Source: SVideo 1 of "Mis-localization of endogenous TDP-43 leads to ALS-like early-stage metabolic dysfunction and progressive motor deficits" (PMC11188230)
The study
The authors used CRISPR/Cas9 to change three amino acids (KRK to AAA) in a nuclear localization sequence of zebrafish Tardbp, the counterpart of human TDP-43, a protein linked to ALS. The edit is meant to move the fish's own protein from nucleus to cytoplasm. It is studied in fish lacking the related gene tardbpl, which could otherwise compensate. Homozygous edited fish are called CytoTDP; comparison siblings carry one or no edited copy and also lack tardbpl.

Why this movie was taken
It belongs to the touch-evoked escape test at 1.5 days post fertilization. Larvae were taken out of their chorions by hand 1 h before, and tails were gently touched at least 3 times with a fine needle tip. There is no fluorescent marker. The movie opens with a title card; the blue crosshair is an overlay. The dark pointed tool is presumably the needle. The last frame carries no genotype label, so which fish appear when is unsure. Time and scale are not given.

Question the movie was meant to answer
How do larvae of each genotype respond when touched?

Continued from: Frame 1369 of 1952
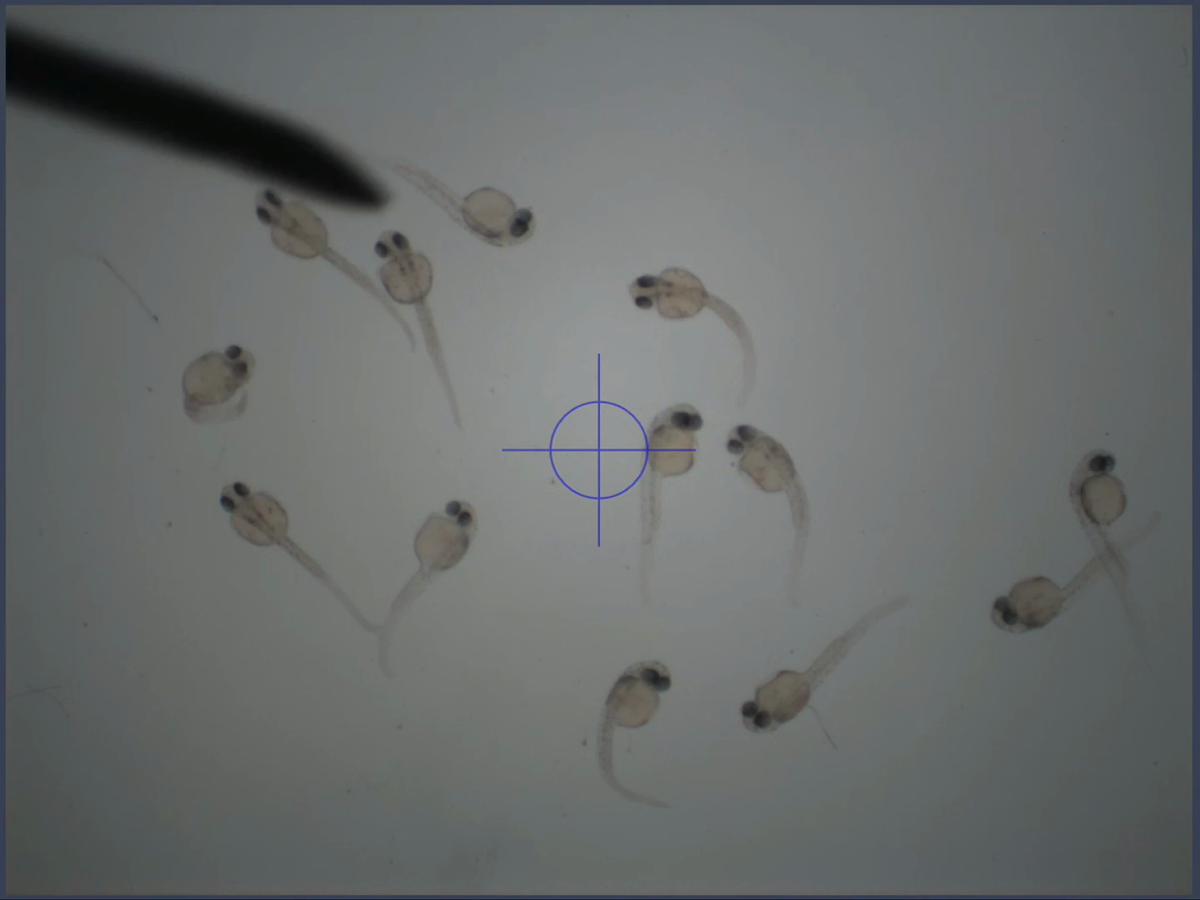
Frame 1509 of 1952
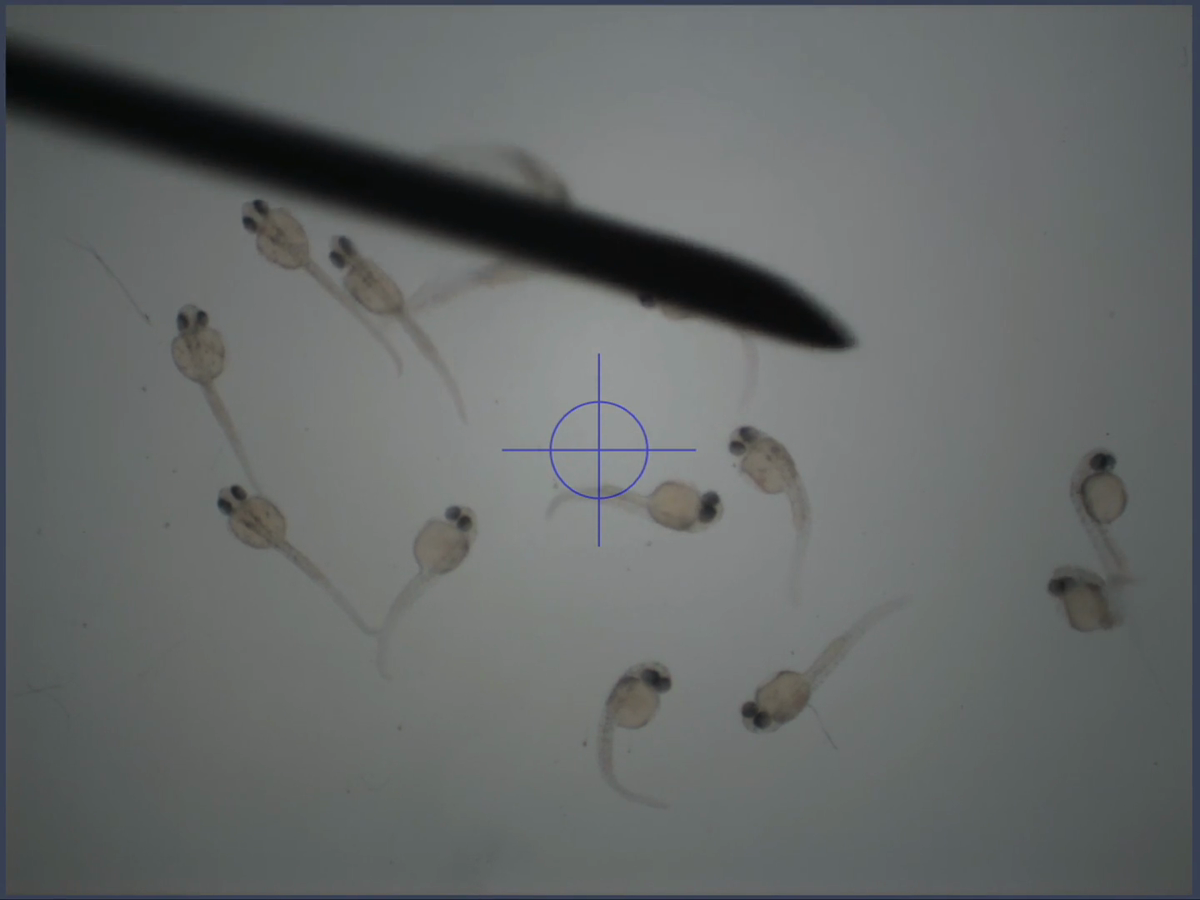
The CytoTDP larvae keep producing strong trunk bends that switch sides but end almost where they began. The curled larva has straightened close to its old position. The second larva, whose head had been near the needle, coils to one side, reopens, coils to the other, then folds back toward the first side before straightening nearly in place. Head contact could have excited trigeminal neurons instead of Rohon-Beard cells, but contact was not seen.

The third larva gives the clearest touch sequence. It stays still until the tip reaches its tail, then folds, reopens and folds the other way, so that its tail later lies on the opposite side with the yolk little displaced. Left and right trunk muscle therefore both contract, and in turn. This fits a circuit that alternates as whole-body coils, as normal younger embryos do, better than loss of sensation or paralysis. The shaft now hides its blurred body, so swimming may still follow.

Two untouched larvae far from the needle also coil, one of them turning about a quarter turn with a small shift and the other going on bending. Spontaneous coiling, also typical of earlier stages, would fit delayed maturation, though a shared water disturbance is possible.

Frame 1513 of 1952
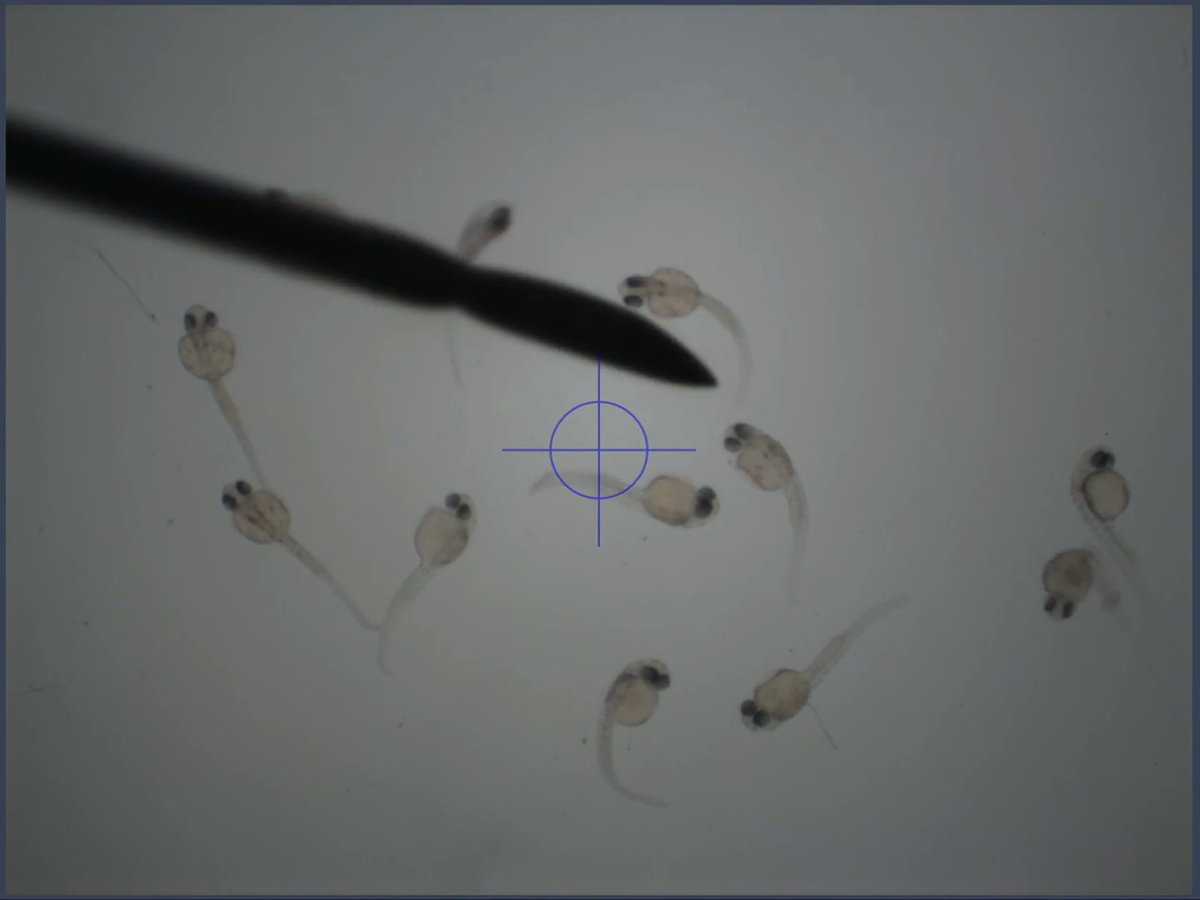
The CytoTDP motor circuit is still active, but escape remains unproven. The third larva has ended its blurred movement with its head rotated outward and rolled nearly onto its side beside the shaft, its tail probably on the other side. That is a large turn with little clear travel. Muscle probably began it, given the earlier folding, but the withdrawing needle could have swung or rolled the body, so a swim cannot be claimed. Two neighbours have also lost their resting positions or become hidden under the shaft, and direct pushing could explain both.

The better evidence comes from the lower larva of the distant pair. Within four frames its head swings about a quarter turn while its yolk moves only slightly and its trunk stays curved and blurred. Its partner barely shifts, so active one-sided contraction fits better than water drag. Without a nearby needle this is probably a spontaneous coil, or one set off by the partner's touch. The larva near the tip's path stays at rest, though contact is uncertain.

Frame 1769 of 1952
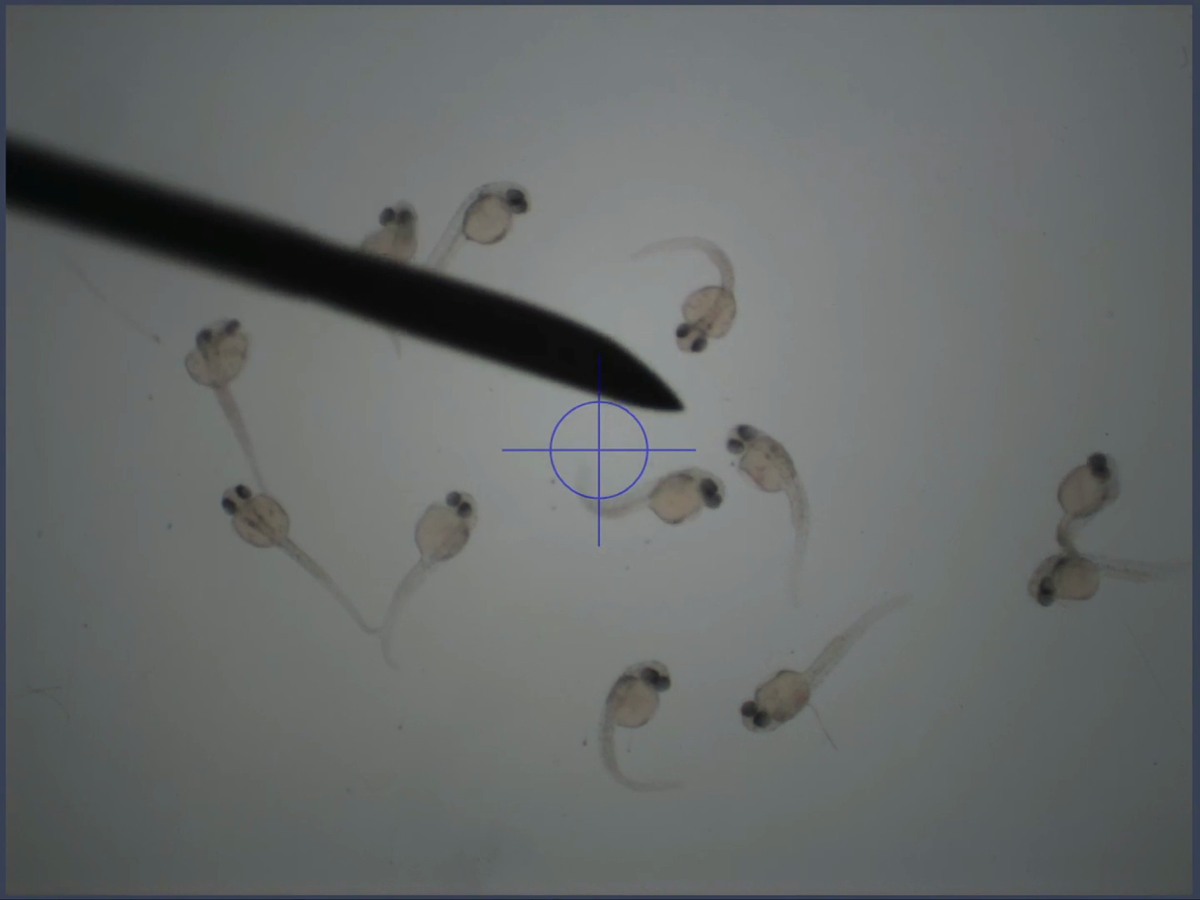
The CytoTDP trunk circuit responds repeatedly, but its bends still do not become lasting travel. One larva stays put while the tip lingers at its tail, then coils; it comes to rest with its head pointing well away from its old heading and its yolk displaced by less than a yolk diameter. When the tip reaches that tail again, the head swings over and the tail next lies curved to the opposite side with the yolk almost in place. Pushing could contribute, but repeated responses in one fish suggest that sensation and motor output both survive, while thrust does not build up.

The central larva turns, folds into a coil and reopens with its tail curved the other way after the tip reaches it, again with only a slight body shift.

At least three untouched larvae bend too. One of the distant pair coils, another larva folds tightly and reopens in place, and the hooked larva curls, straightens and returns to its hook. Repeated coiling without contact fits a spontaneously active spinal circuit of the kind known from younger embryos.

The previously rolled larva rests where it was, which argues against a delayed escape. The two neighbours reappear once the shaft lifts, so concealment explains at least part of their disappearance. Poor alternation or delayed maturation both remain possible.

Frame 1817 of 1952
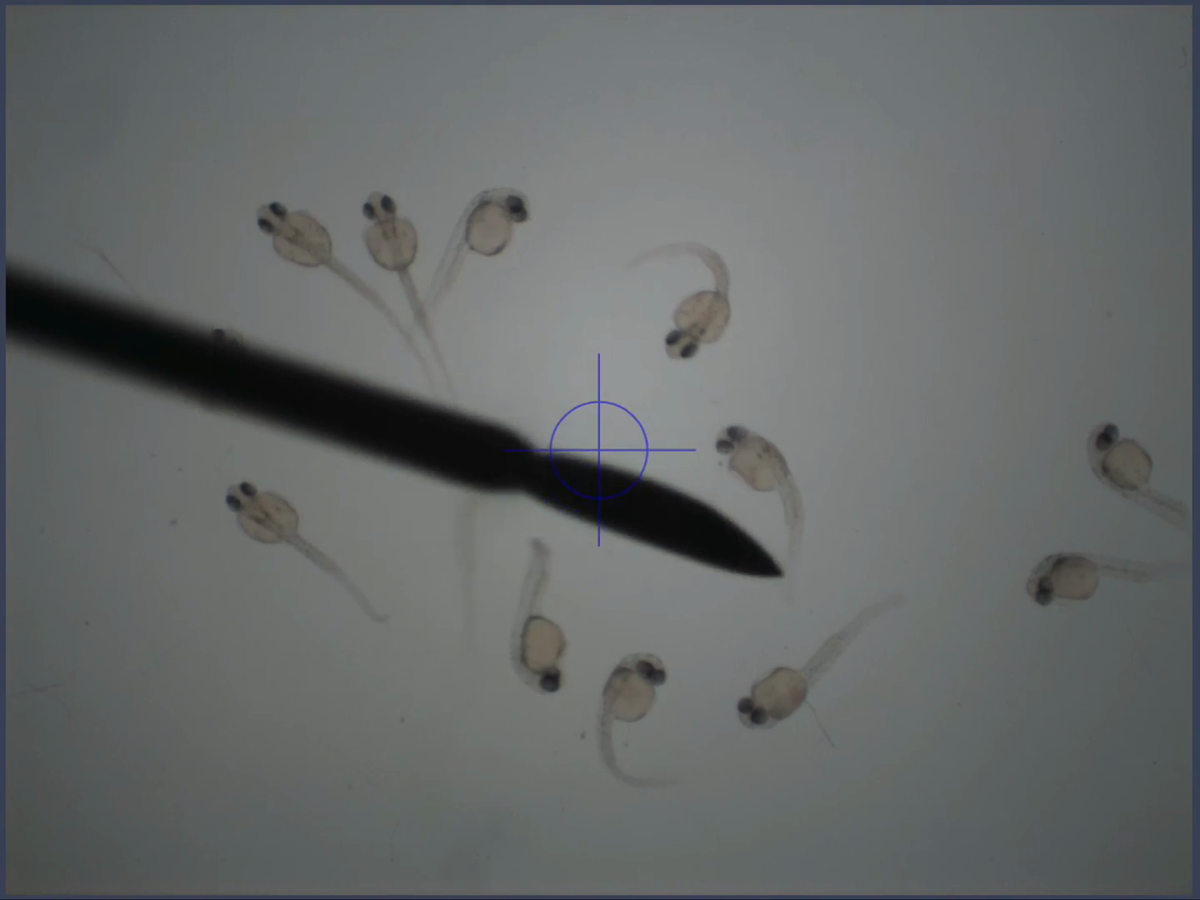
One touched CytoTDP larva has now left its place, so the earlier view that bends never become travel needs softening. The needle reaches the central larva's tail; soon after, the larva is a blur beside the tip, then comes to rest about a body length away with its head turned. Some swimming thrust is possible, but most of the displacement occurs while the tip is next to it, and little follows once the needle leaves, so a push may account for much of it.

The others still coil in place. Two larvae fold tightly as the shaft passes, then reopen near their old positions; contact or stirred water could have triggered both. A distant larva, beyond the needle's reach, also bends, and its tail ends on another side with a small body shift, probably a spontaneous coil. Force generation thus survives, while propulsion appears weak or immature. The needle now lies at another tail, with no response yet.

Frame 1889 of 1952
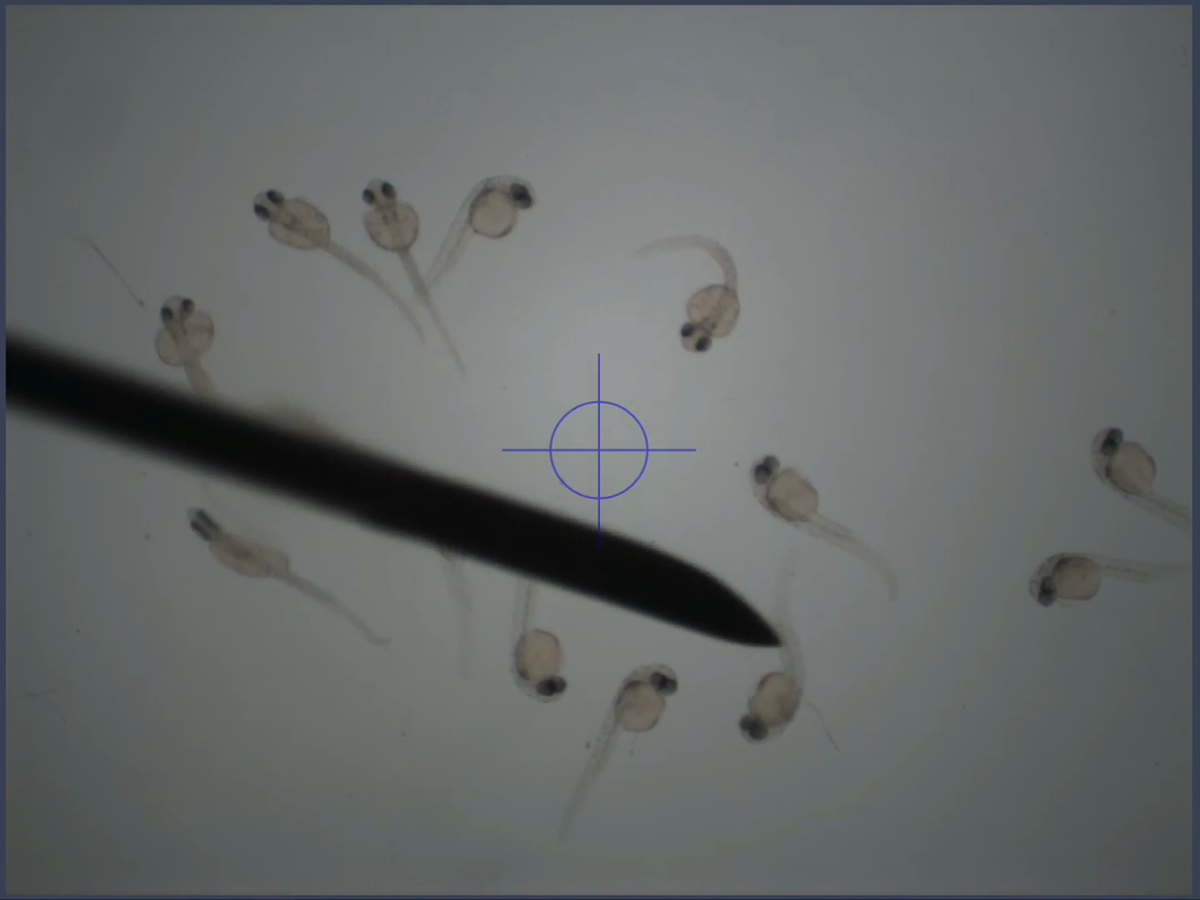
The touched CytoTDP larva now responds with a coil and no escape, which supports bending without effective propulsion. It stays still at first with the needle tip at its tail, then blurs into a tight curl and keeps its tail bent for a while as the needle moves past. It ends extended, with its yolk less than one yolk diameter from where it began. Touch has probably reached motor neurons and muscle, but without enough alternating tail beats for thrust; the needle could account for part of the small shift.

An untouched neighbour sweeps its tail to the opposite side and then straightens it, its yolk almost in place. This slow reversal is probably a spontaneous bend, showing that this fish can actively change posture without swimming.

The larva the needle reaches next shows a displaced tail and slightly turned head, but pushing could explain both. Another near the shaft appears rolled or tilted, perhaps actively or by water drag. Weak alternation and delayed maturation remain unseparated.

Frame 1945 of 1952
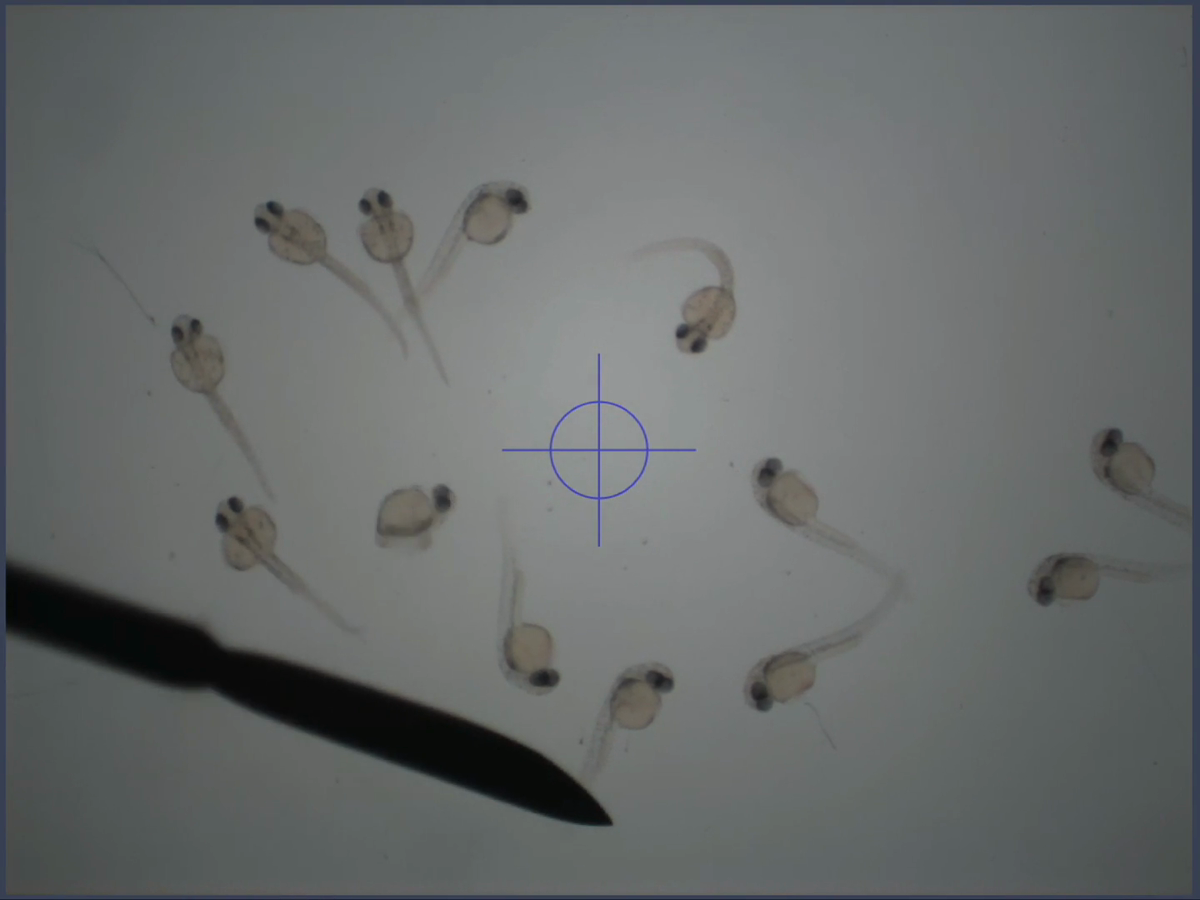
The touched CytoTDP larva's trunk muscle clearly contracts, settling the earlier doubt that the needle had merely pushed its tail. As the tip backs off, the tail folds tightly against the yolk, then reopens more slowly and extends to a new angle, with the yolk displaced by less than its own diameter. Touch probably reached motor neurons and muscle, but a single coil followed by relaxation gave no escape.

A second larva rests straight once the shaft clears it, then swings its head about a quarter turn and curls tightly almost in place, with the needle well away. This is probably a spontaneous coil or a late reaction to stirred water. The tilted larva is upright after the shaft passes; active righting and water drag cannot be separated.

The last larva stays still with the tip by its tail, contact uncertain. Overall, CytoTDP larvae often bend but rarely travel, unlike controls, which points to impaired or immature propulsion rather than paralysis. Behaviour alone cannot locate the defect or show where Tardbp is.

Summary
A zebrafish larva escapes touch when skin sensory neurons (Rohon-Beard cells in the trunk and tail) excite spinal and probably hindbrain circuits, whose motor neurons drive a trunk bend and then alternating beats that give thrust. That wiring is known from other work; the movie shows only its output. Title frames (21 to 137) show no fish. Control larvae (by frame 381 to about 1041) mostly rested until the needle reached them, then bent and left their places, usually stopping within a few body lengths or out of view. Swimmers also set off larvae they ran into (705 to 977). At least one bent without visible touch (1041).

CytoTDP larvae (from 1073) also rested, but touched and untouched fish coiled strongly from about 1225 to 1945, mostly reopening or turning near where they began. Several coiled first to one side and then to the other (1361, 1369, 1509). One travelled about a body length beside the needle (1769 to 1817), perhaps partly pushed. Their muscle therefore contracts on both sides and touch probably reaches it, while propulsion is weak, poorly patterned or immature. Tardbp's location was never visible.

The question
The movie answers partly. Controls typically responded to tail contact with a bend and displacement (137 to 381, 381 to 529, 705 to 1033). CytoTDP larvae more often coiled or turned with little travel (1225 to 1369, 1509, 1769, 1817 to 1945), and some gave no visible response while the needle lingered. This supports a reduced escape, not paralysis. Contact depth was uncertain, touches were unequal, the needle could push fish, and some bends were spontaneous, so no response rate follows. The recording also holds the same picture for several frames in about a third of its length, in both clips, so delays and swimming speeds cannot be read. Only one clip represents each group, time is uncalibrated, and controls with zero and one edited copy are not distinguished. The site of the defect remains unknown.

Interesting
Control larvae carry dark melanophores over head, yolk, trunk and tail (701), whereas CytoTDP larvae have few despite dark eyes (1073, 1945). Dark spots outside the eyes cover roughly 13 to 24% of each control body but 3 to 9% of most CytoTDP bodies. The difference is clear, its cause uncertain: delayed development, a neural-crest pigment defect, or a genetic background without skin melanophores. Stage siblings by somites and head-trunk angle, follow pigment to 3 days, check the mitfa genotype, and label melanoblasts with mitfa or dct.

CytoTDP larvae coil without nearby contact at least eight times, in about six fish (including 1225, 1361, 1509, 1769, 1817, 1945), against one clear case in controls over a similar length of footage with fewer fish. Their paired coils to opposite sides match a stage that normally appears at about 24 hours, before touch-evoked swimming at about 27 hours (PMC8492062), so an immature circuit is a strong candidate; stirred water is an alternative. Confidence is moderate. Count single and double coils in undisturbed fish from 17 to 48 hours, comparing stage-matched siblings.

Some CytoTDP coils stay bent or reopen slowly through many successive new pictures (1889, 1945); others that seem to persist coincide with held pictures. Normal embryonic coils are themselves slow, so immaturity could explain this, as could prolonged motor bursts or slow muscle relaxation. Confidence is low without a time scale. Use high-speed video, motor nerve recordings, muscle calcium imaging and direct muscle stimulation, then restore nuclear Tardbp in neurons or muscle separately.

